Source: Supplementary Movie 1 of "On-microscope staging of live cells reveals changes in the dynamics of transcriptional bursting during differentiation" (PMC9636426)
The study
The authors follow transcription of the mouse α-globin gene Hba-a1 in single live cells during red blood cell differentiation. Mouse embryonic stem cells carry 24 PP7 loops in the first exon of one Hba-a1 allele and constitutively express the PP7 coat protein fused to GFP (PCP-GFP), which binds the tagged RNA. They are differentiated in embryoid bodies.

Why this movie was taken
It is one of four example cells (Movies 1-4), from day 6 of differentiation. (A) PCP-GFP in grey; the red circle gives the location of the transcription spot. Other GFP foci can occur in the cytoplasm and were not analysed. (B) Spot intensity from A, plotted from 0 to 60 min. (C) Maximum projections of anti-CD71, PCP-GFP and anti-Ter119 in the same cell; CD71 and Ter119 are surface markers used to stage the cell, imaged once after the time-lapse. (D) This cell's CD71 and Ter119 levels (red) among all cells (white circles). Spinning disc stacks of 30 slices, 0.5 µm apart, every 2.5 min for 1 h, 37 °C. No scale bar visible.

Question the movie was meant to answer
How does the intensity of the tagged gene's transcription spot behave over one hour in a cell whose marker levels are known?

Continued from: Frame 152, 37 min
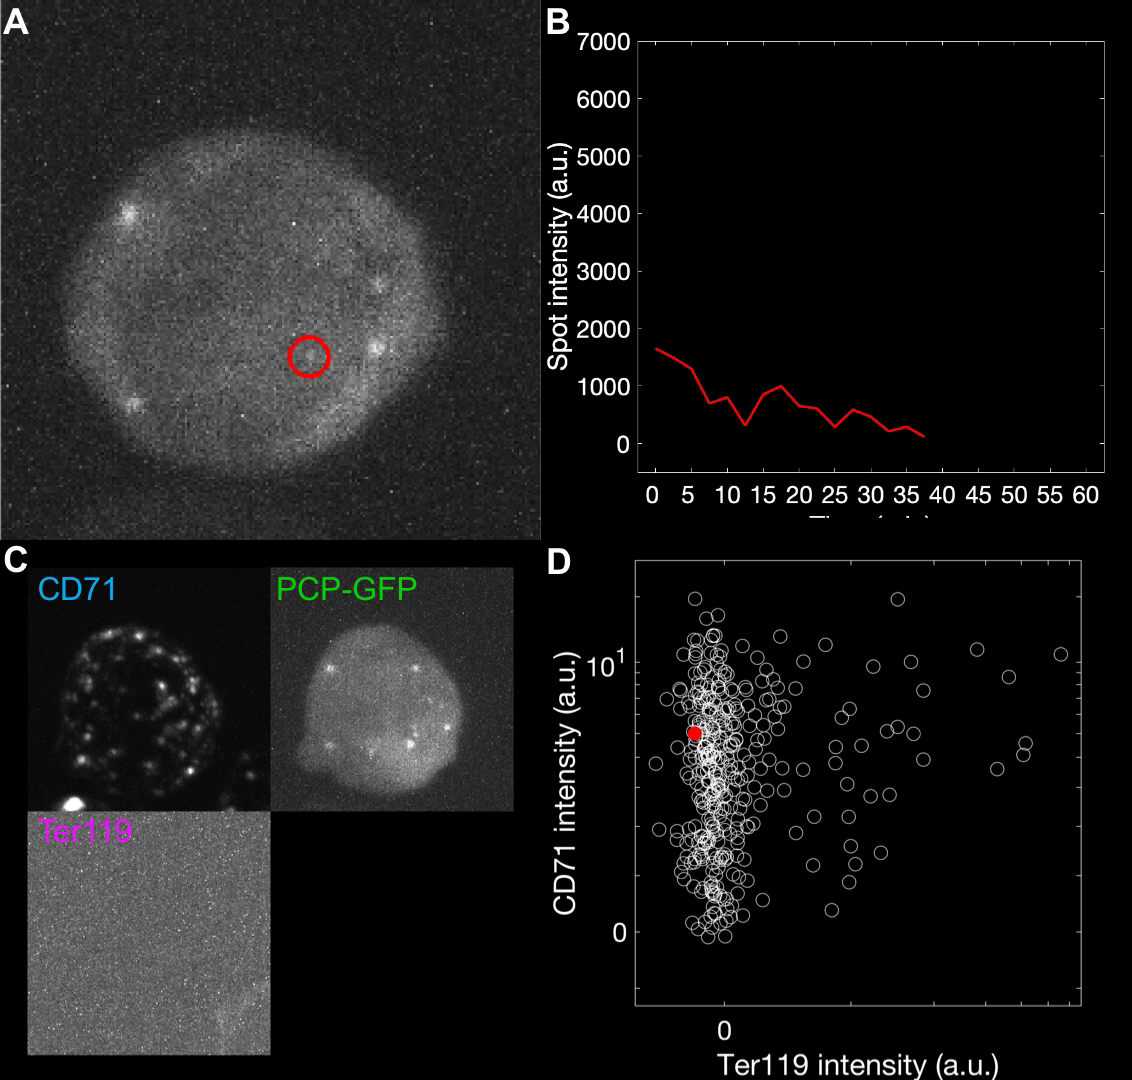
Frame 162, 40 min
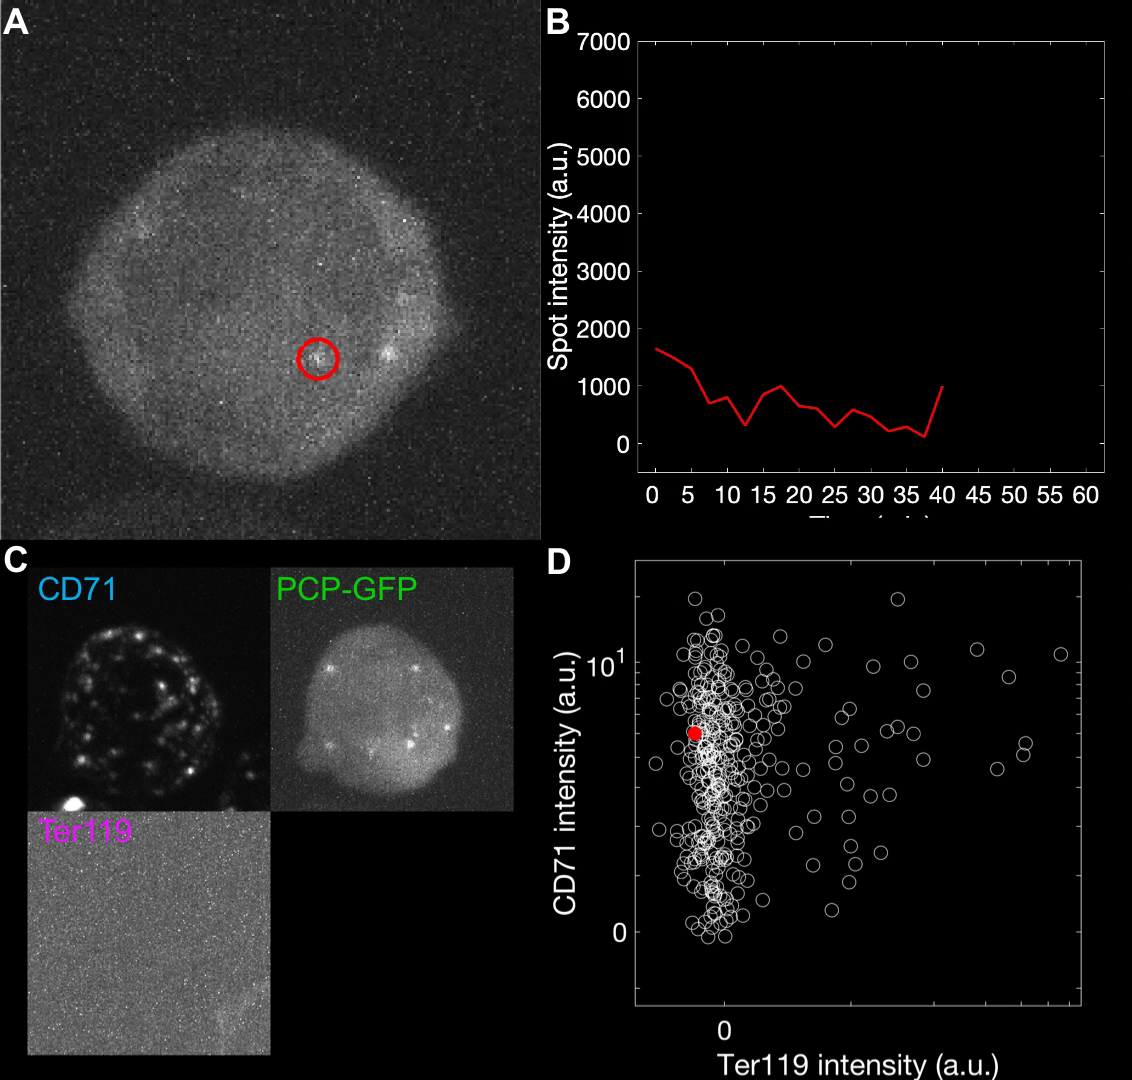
The tagged allele has switched back on after its quiet spell, with several polymerases probably starting close together. Spot intensity jumps from about 125 to 1,000, the largest single-step rise so far and beyond the earlier scatter, as a clear PCP-GFP focus returns to the site. The focus keeps nearly the same position relative to the cytoplasmic focus beside it, so a different particle drifting into the circle is unlikely.

The gene therefore seems to have paused rather than shut down: it was near silent for at least 5 min, then restarted within one step. This favours bursts separated by real off periods, and the falling trend noted at 32 min was not a lasting decline. One high sample cannot yet show how long this burst lasts.

The two foci across the nucleus nearly vanish while the one beside the gene persists, suggesting the cell tilted through focus. Some of the spot's clearer appearance could share that cause, although a stack-based measurement should be less affected.

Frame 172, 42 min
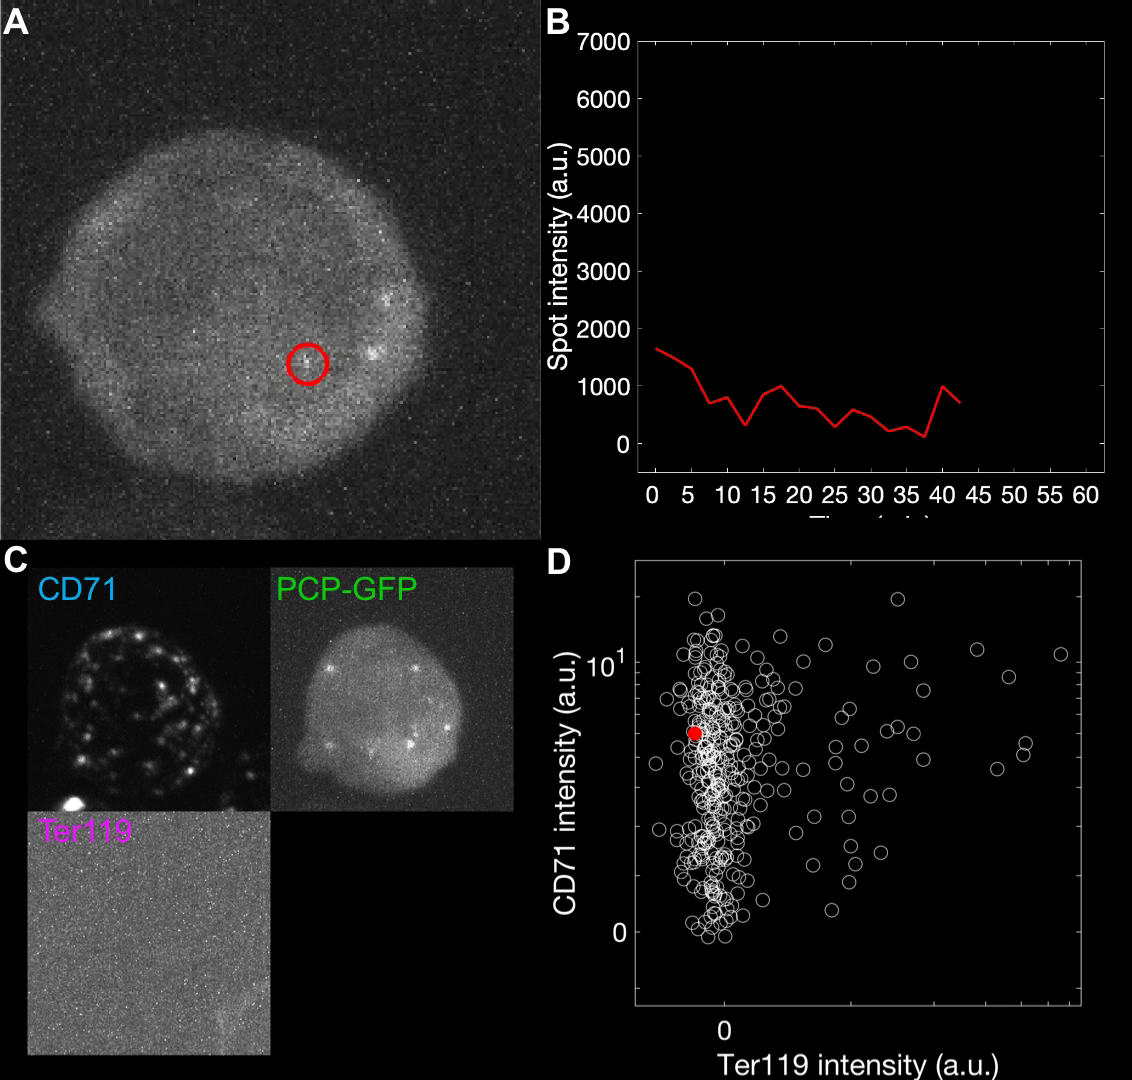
The tagged allele is still transcribing one step after its restart, so the recovery now rests on two samples rather than one. Spot intensity eases from about 1,000 to 700, a drop within the earlier scatter, and a small, somewhat dimmer PCP-GFP point remains at the site, in nearly the same place relative to the cytoplasmic focus beside it. About a third of the RNAs counted at 40 min could still be awaiting release, which would account for roughly 300 of the present signal. The rest probably needs polymerases that started since then.

Initiation may already be slowing, but one modest fall cannot show that the burst is ending. The highest sample of this restart matches the 17.5 min peak and stays below the opening 1,650, so the gene has returned to its weaker mode of activity, although a brief higher peak between samples could have been missed.

A second focus sharpens in the rim near the gene as the cell shifts and its outline changes, more likely through movement into focus than RNA export.

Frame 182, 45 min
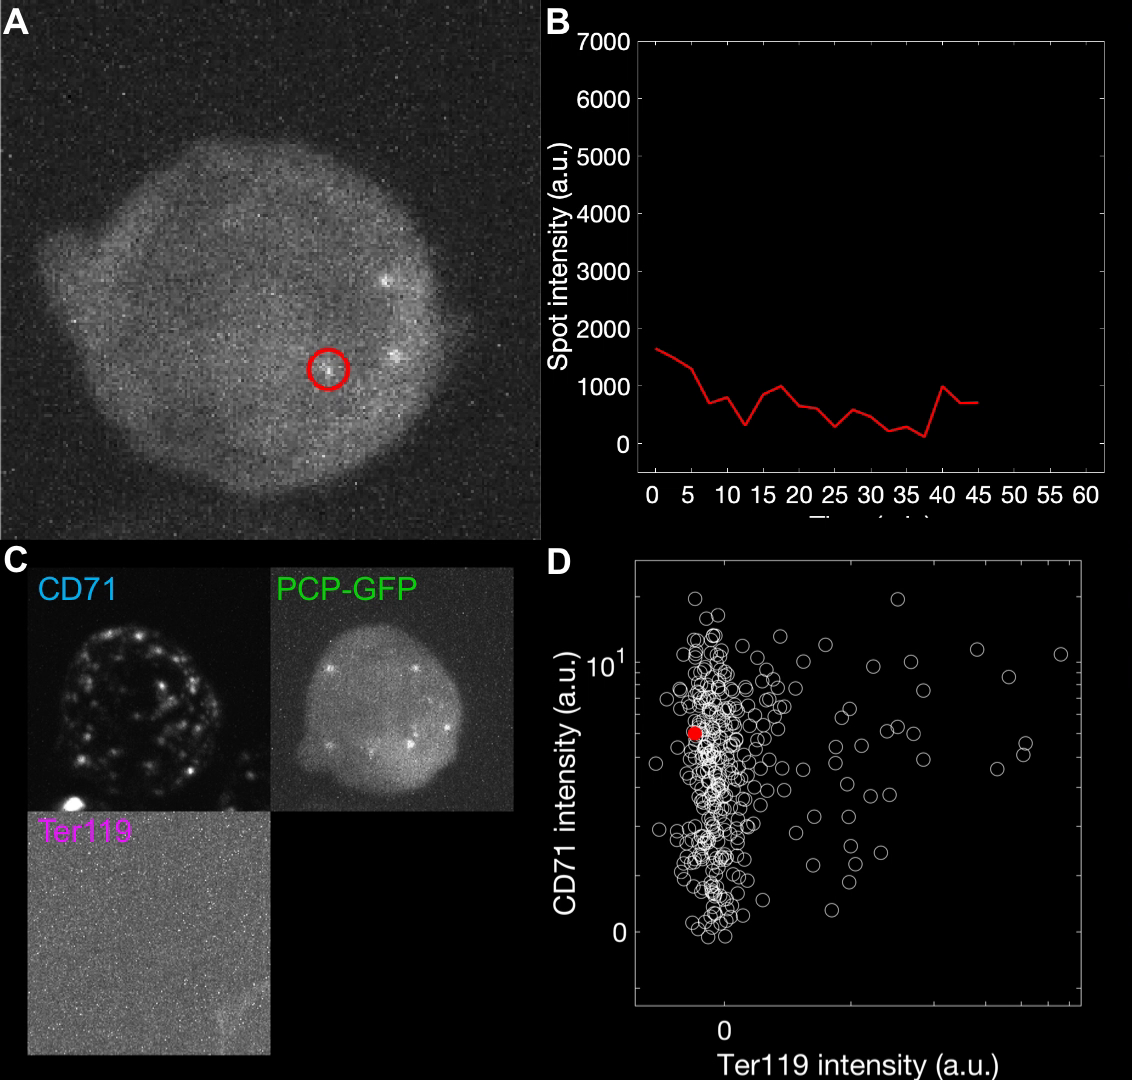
The tagged allele is holding its restart: initiation and release are roughly in balance, at a low level. Spot intensity stays at about 700, and the PCP-GFP focus looks clearer than at 42.5 min. This weakens the last note's suggestion that initiation might already be slowing. Three raised samples now span 5 min; if all these polymerases had started before 40 min, fewer than a tenth of their RNAs should remain at release times like those of the β-globin reporter. More likely, new polymerases keep starting a few at a time, although slower release could also hold the signal up. Two equal readings can still hide rises and falls between samples.

The cell is also reshaping its surface: the bulge across the nucleus from the gene enlarges and contains diffuse PCP-GFP, so it is probably a cytoplasmic protrusion or bleb. The gene and the nearest cytoplasmic focus keep their spacing while the other focus in that rim moves away from its neighbour, consistent with the cell turning or deforming. The steady spot intensity through this movement argues that reshaping is not driving the trace.

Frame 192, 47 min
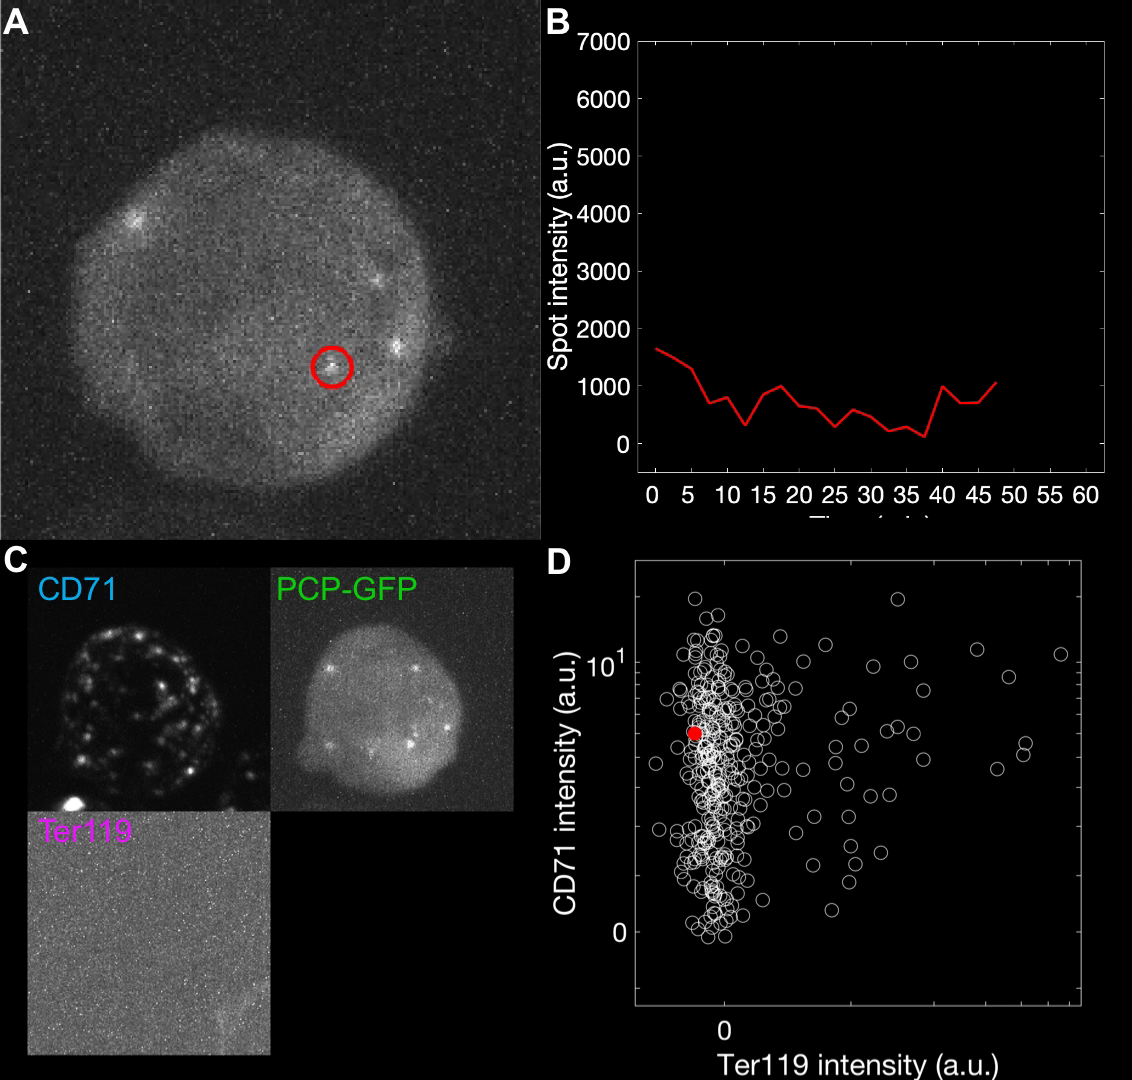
The tagged allele keeps its restart going and has probably gained a few nascent RNAs, so initiation now slightly outpaces release. Spot intensity rises from about 700 to 1,050, just above the 17.5 and 40 min peaks, and the PCP-GFP focus is a little stronger. Slow release alone could have held the 45 min plateau but cannot add RNA, so if this rise is real, new polymerases have started. The step of about 350 is still within the earlier scatter. Firmer is the duration: four samples spanning 7.5 min now stay at 700 or more, so this active period has outlasted the quiet spell before it, though it remains below the opening level.

The protrusion across the nucleus is no longer visible, and a bright cytoplasmic focus reappears near its former base. Bleb retraction or turning of the cell could explain both; the focus is too far from the gene, and too bright, to be read as newly exported RNA.

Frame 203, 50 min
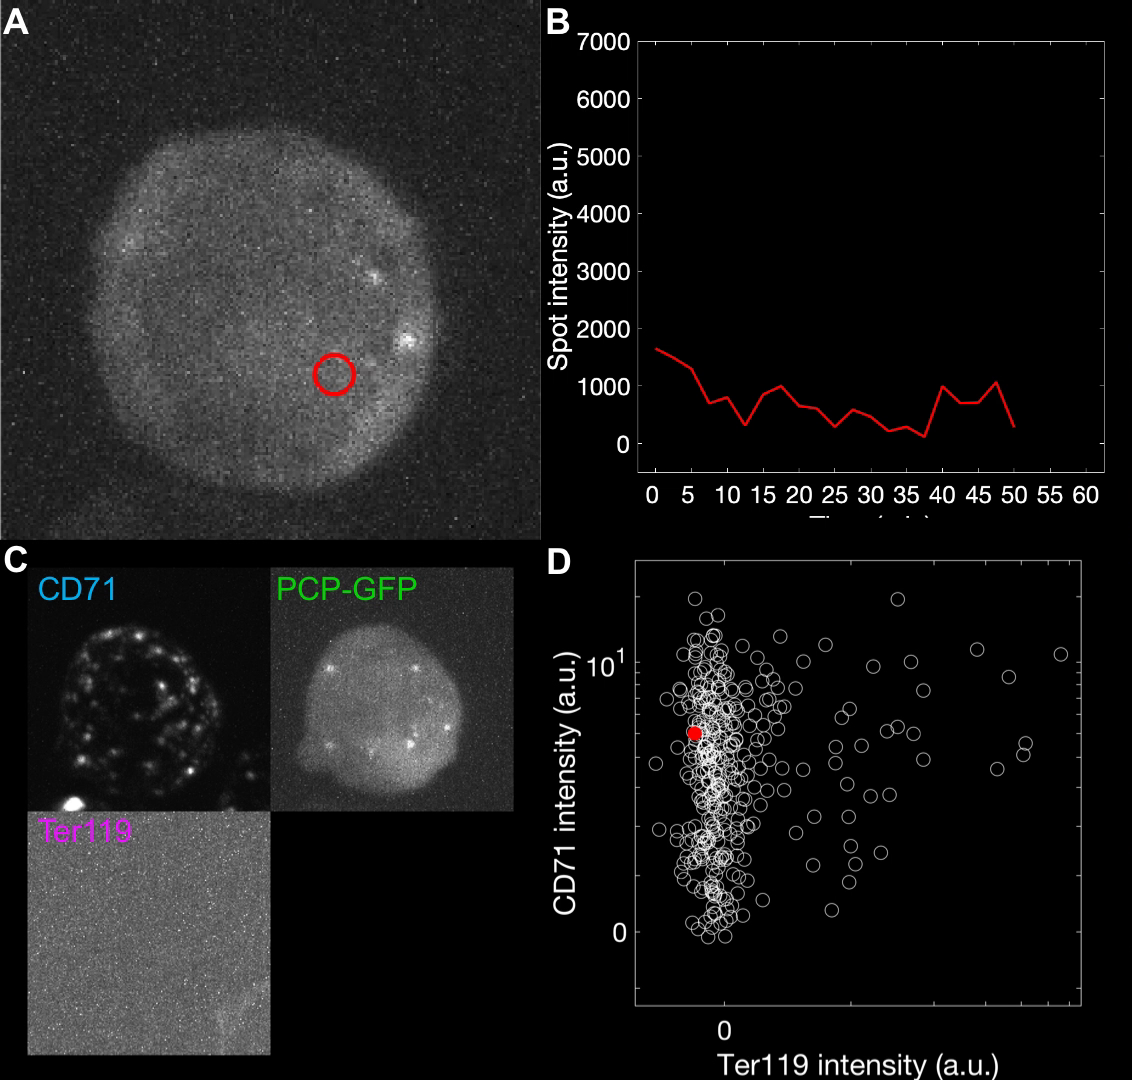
The tagged allele has probably ended, or at least interrupted, its active period: initiation stopped or nearly stopped, and the RNAs on the gene were completed and released. Spot intensity drops from about 1,050 to 300, the largest single-step fall so far, and no PCP-GFP focus is distinguishable at the circled site. Losing most of the signal within 2.5 min weakens slow release as the explanation for the 45 min plateau, and makes repeated initiation since 40 min more likely. That period spanned at least 7.5 min between two low readings, which resembles a small burst, though one low sample could be another brief gap.

PCP-GFP has not run out, because the cytoplasmic focus nearest the gene brightens. The focus across the nucleus fades, so the cell probably turned again. A faint point lies just outside the circle, toward the rim; if it were the displaced gene, the fall would be overstated, but it is dim too.

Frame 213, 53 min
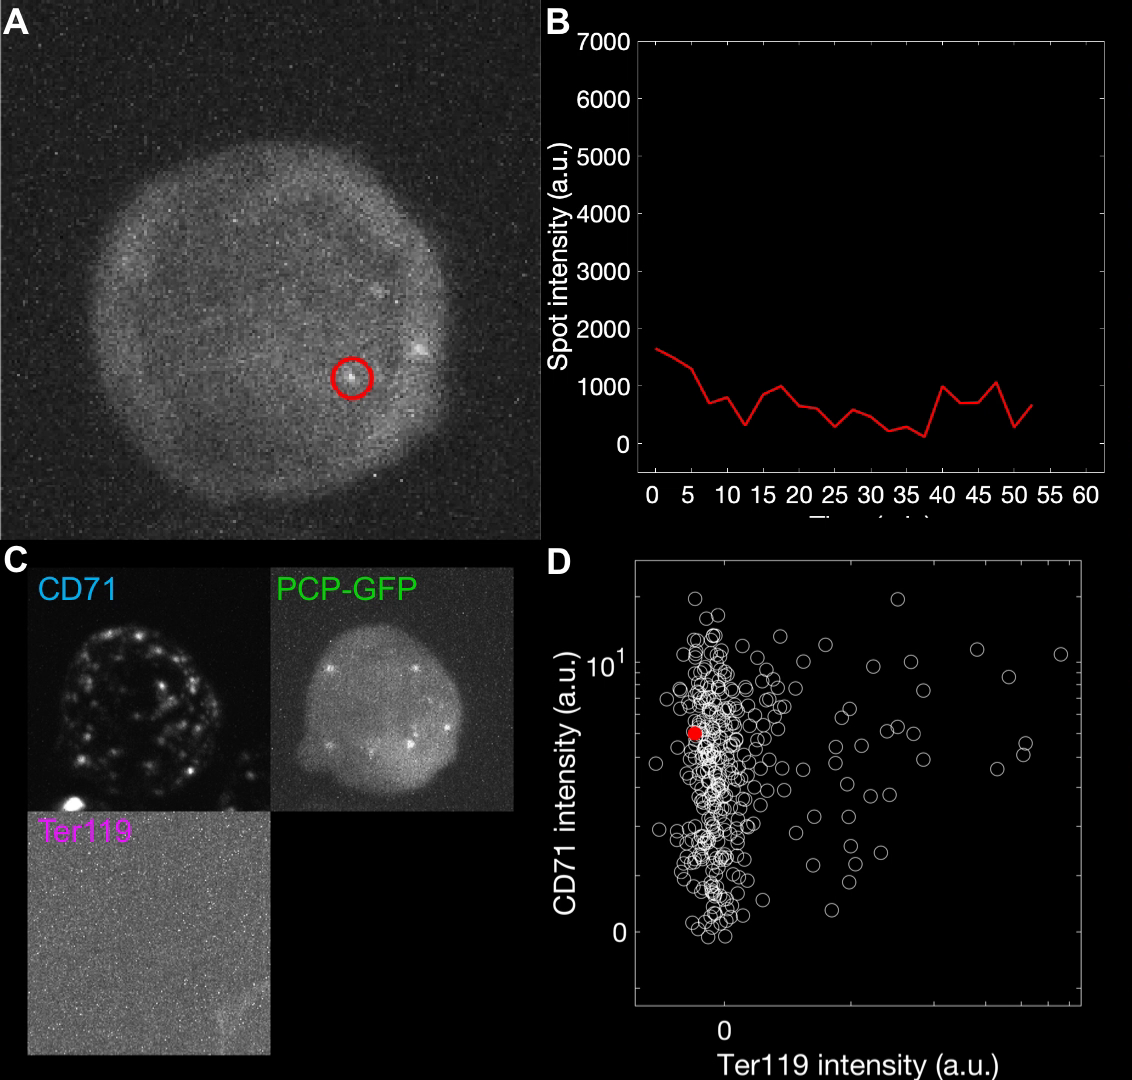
The tagged allele has resumed initiation after a short gap: spot intensity climbs from about 300 to 675, and a compact PCP-GFP point is back at the transcription site. The last note's "ended" was therefore premature; like the lows at 12.5 and 25 min, this one lasted a single sample, unlike the quiet spell of at least 5 min before 40 min. The traced level is close to the 42.5-45 min readings, so a few new polymerases would be enough. Unlike the 28 min rise, when the visible point did not brighten, the focus here goes from indistinguishable to about as bright as at 47.5 min, which makes new RNA on the gene much more likely than noise.

The returning spot sits nearer the previous circle position, relative to the neighbouring cytoplasmic focus, than the faint point outside it. That weakens the idea that tracking missed the gene at 50 min, though cell deformation makes the comparison rough. Both cytoplasmic foci near the gene dim as its spot returns, so a general gain in PCP-GFP signal does not explain the recovery.

